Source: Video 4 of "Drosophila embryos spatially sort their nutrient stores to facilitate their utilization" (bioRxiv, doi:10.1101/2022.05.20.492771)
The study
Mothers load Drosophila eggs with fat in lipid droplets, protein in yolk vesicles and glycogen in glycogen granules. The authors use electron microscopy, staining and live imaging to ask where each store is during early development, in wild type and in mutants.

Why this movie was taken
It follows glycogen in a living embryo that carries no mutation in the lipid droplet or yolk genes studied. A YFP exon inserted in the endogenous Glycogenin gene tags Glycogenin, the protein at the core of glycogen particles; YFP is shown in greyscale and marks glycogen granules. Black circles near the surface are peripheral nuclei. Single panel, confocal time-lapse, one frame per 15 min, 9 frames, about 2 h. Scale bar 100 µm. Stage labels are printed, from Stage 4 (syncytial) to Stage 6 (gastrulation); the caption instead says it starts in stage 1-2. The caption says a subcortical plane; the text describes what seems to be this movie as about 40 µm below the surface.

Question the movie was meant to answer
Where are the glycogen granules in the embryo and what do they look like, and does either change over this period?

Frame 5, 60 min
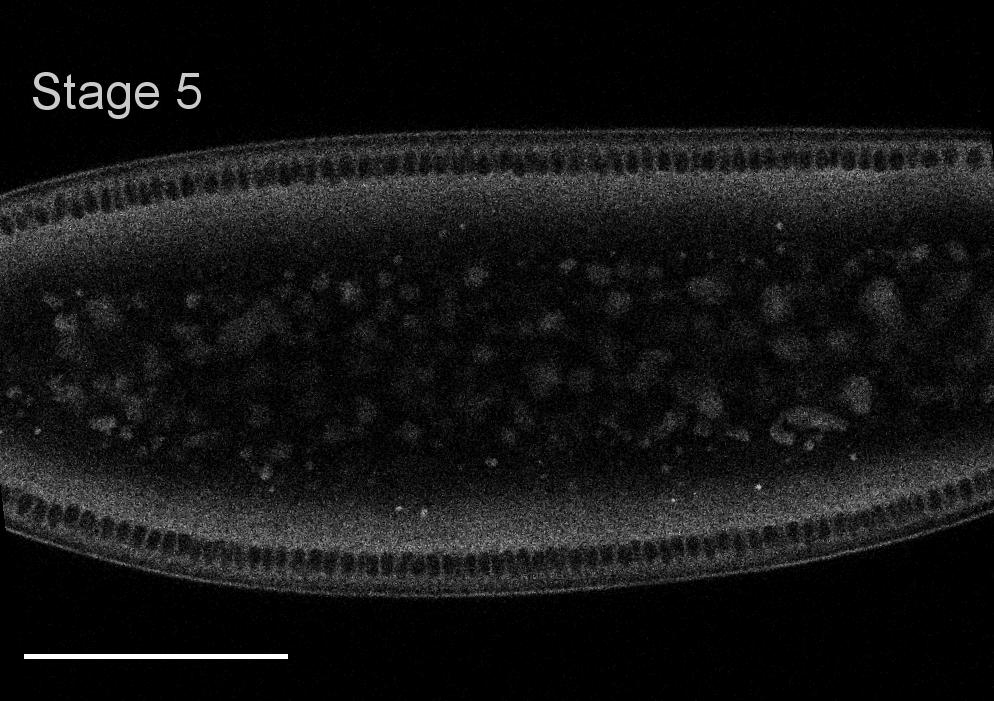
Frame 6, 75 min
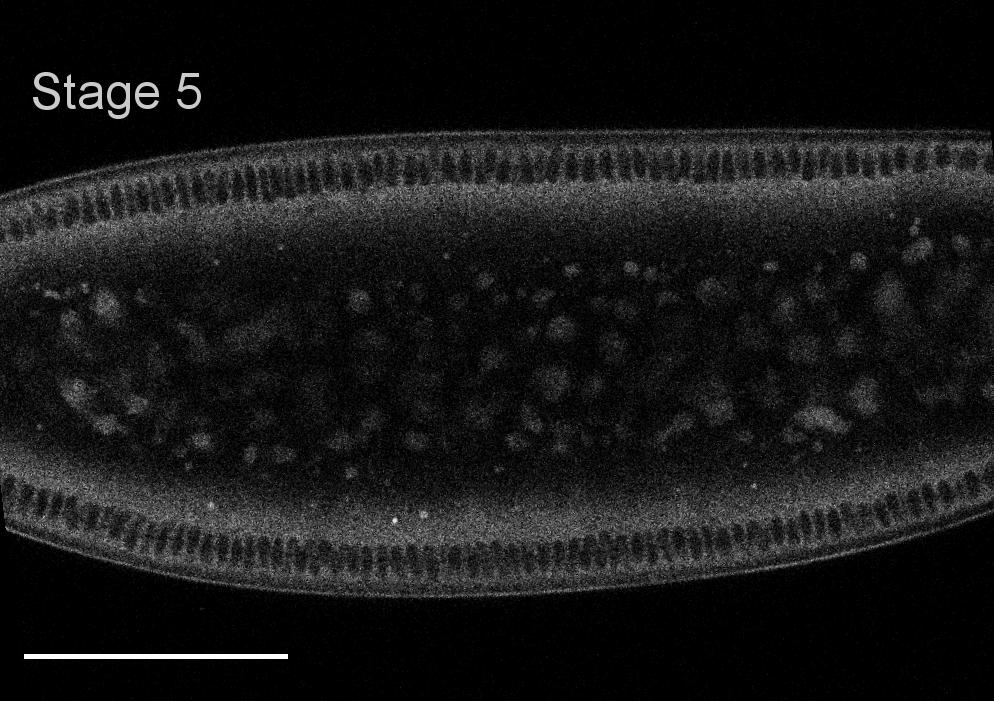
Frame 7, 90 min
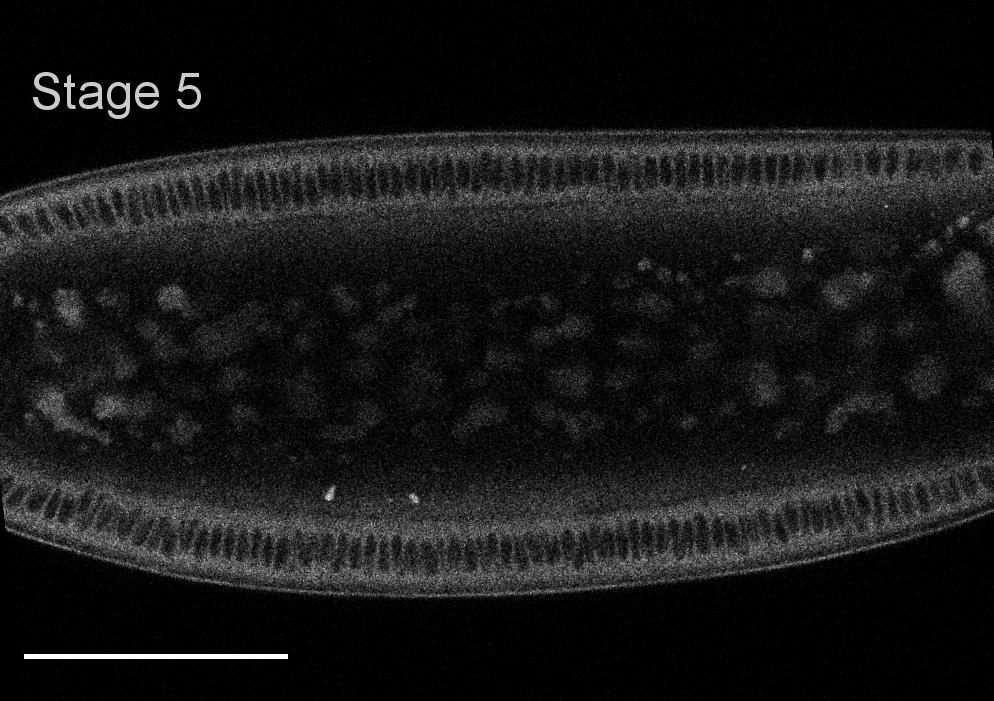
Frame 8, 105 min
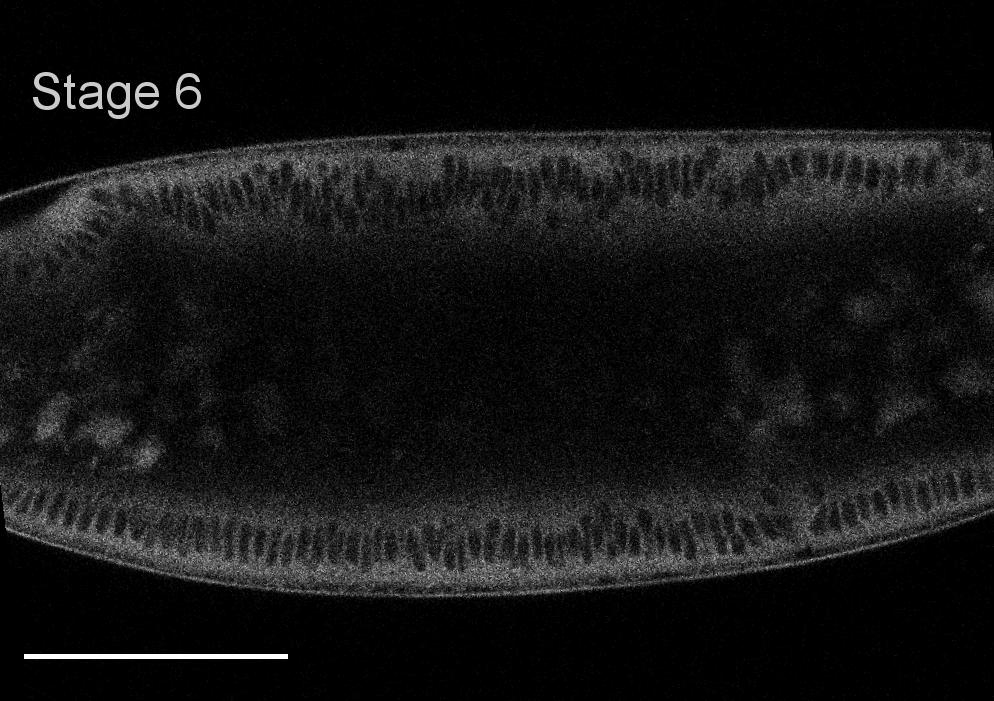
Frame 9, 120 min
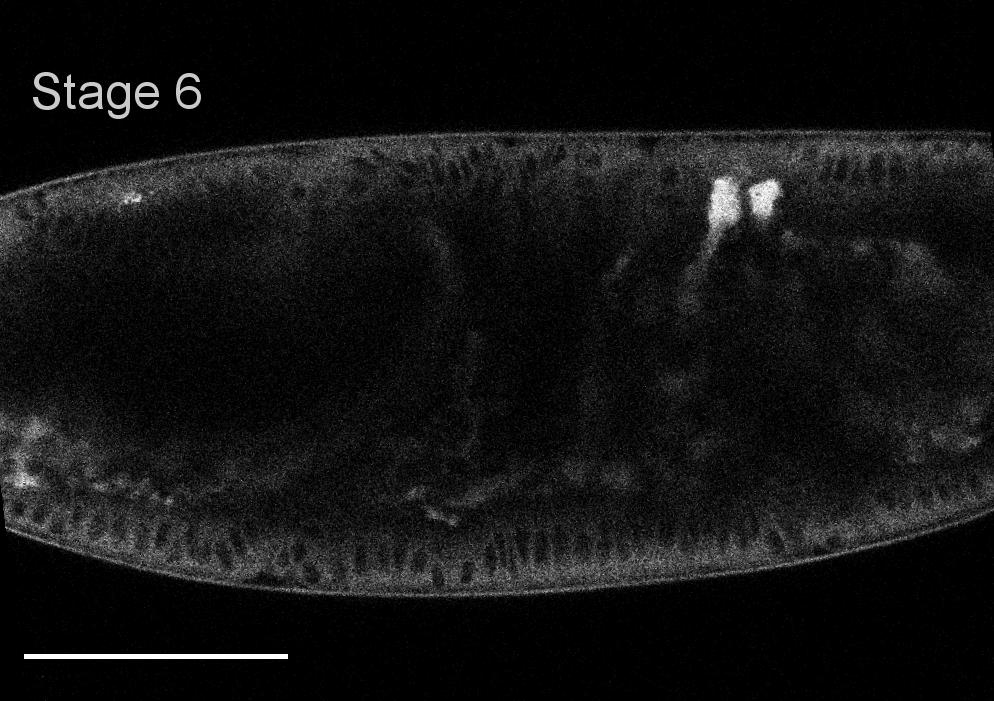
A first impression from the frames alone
Yolk glycogen parts toward both ends before folding is visible, then vacates mid-embryo. Seen: after near-stillness at 60-75 min, glycogen bodies on the two sides of mid-embryo move in opposite directions by 90 min (notes: up to about 20 µm), while both nuclear rows are still regular. At 105 min the mid-embryo yolk is nearly free of visible granules, with clusters left toward both ends. Inference: tissue entering the yolk from another plane, for example a ventral furrow, could push yolk axially, so the glycogen would report an early gastrulation force and leave the store unevenly distributed. Extra scattering by overlying tissue could explain the dimming at 105 min but not the opposed movement at 90 min.

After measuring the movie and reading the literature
Fly yolk stretches lengthwise just before visible folding
In the one living fly embryo that could be tested, glycogen lumps in the yolk move apart toward both ends just before tissue folding is seen in this plane, but the later 'empty' middle is at least partly a dimmed view of lumps that are still there.

First, what could not be tested: the cause. There is one embryo, one plane, one marker and a frame every 15 min, and none of the five other movies covers this stage at mid-embryo (two of these known from captions only).

At the end of cellularization the fly embryo is a sheet of cells around a yolk cell that holds the glycogen. The first reader saw glycogen bodies part toward both ends before folding, then leave the middle. The first half is real in this embryo; the second is not established.

The yolk shifts almost rigidly at 60-75 min (about +3 µm), then parts at 75-90 min: about 13 µm leftward on the left, still in the middle, 19-27 µm rightward on the right. A linear fit gives 13% stretch from 211 of 280 windows, against about 1% in earlier pairs. Matches beat a mismatched-template null at 6 of 6 positions. The envelope is fixed and nuclear counts are unchanged, so the yolk moves while the visible epithelium is not stretched. Untidy points: a flipped frame passed in 47 windows, and the extreme left edge did not share the motion. Nuclear rows are regular at 90 min and disordered at 105 min, which does not show that flow precedes folding elsewhere in the embryo.

By 105 min the sides have parted by a further 10-14 µm each. That could open about 25 µm, yet 170-190 µm looks empty. Inside the dark region the 90 min pattern is recovered, at the neighbours' shift, at 5 of 9 positions; at the other 4, around the very centre, nothing beats the null. Contrast fell about 70% but haze only a quarter to a third, so this is not plain dimming; scattering, small focal change or partial loss all fit. A dark middle also occurs in this embryo at 0-15 min and briefly in the Jabba movie. Reduced visibility is the better reading (about 70%); an uneven store is not supported.

Tissue entering from above or below is my preferred cause (about 50%, inference): yolk width barely changes in plane at 75-90 min, so incompressible yolk would have to thin across it. Against it, no furrow is seen and the measured width rises at 105 min.

In the parts read, the paper describes inward movement and fusion; Fig 2D-D'', made from this movie, stops at late stage 5. The nearest paper opened models viscous yolk during furrowing. What is left as new is a measured lengthwise yolk stretch in one embryo, an expected kind of motion; He 2014 could not be read.

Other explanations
(a) Late cellularization squeezing the yolk, about 20%: stage fits, but in-plane width barely changes and 60-75 min shows no stretch. (b) Posterior midgut or cephalic folding, or yolk cell contractility, about 25%: the upper-left gap at 105 min fits an early fold; a fold at one end would not readily give opposed flow about the middle. (c) Embryo roll, focus or magnification change mimicking parting, about 5%: fixed envelope, unchanged nuclear counts and high pattern match argue against it. (d) For the dark middle, true clearance, about 30%: contradicted at x=300-400 and 650-700, not excluded at x=450-600; haze falling less than contrast also allows partial loss. Precedents for a dark middle without this flow: the same embryo at 0-15 min (mean 6.5-8.5 against 8.25 at 105 min) and the Jabba movie, whose centre falls from 13.5 to 8.1 around frames 320-332 and is back to 12.4 at frame 338. Scattering and a small focal shift cannot be separated.

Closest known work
Nearest opened: PMC11586522 (passages on yolk), ventral furrow modelled with yolk and cytoplasm as viscous fluid and conserved yolk volume. Same: gastrulation forces move a viscous interior. New here: a measured lengthwise yolk stretch of about 13% in 15 min in 1 embryo, cause untested. PMC4846315 (opened, passages): yolk as an incompressible cross-section of fixed area in a 2D model, so no lengthwise flow in that model. PMC7054018 (opened, passages): review, apical constriction induces hydrodynamic flows, citing He 2014; no axial yolk flow in passages read. PMC4111109 (He 2014): tried, not in the open collection, unread; it could already contain related flow. PMC9187723 (opened; no match for 'yolk'). PMC10449164 (opened, passages): glycogen placed in the yolk cell, no gastrulation yolk flow found. PMC10645513 (not opened, abstract only): axial cytoplasmic flow at the earlier nuclear-spreading stage.

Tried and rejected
Rejected: whole-image stretch or drift; noise matching. Failed: direct displacement of nuclei, ambiguous because of periodic spacing, replaced by counting; flow at 105-120 min (12 windows); vertical flip as a clean null (47 of 280 passed), replaced by a mismatched-template null; pattern recovery at 4 of 9 positions in the dark middle. Could not be run: replication, z or orientation check, second marker, mutant test, reading He 2014.

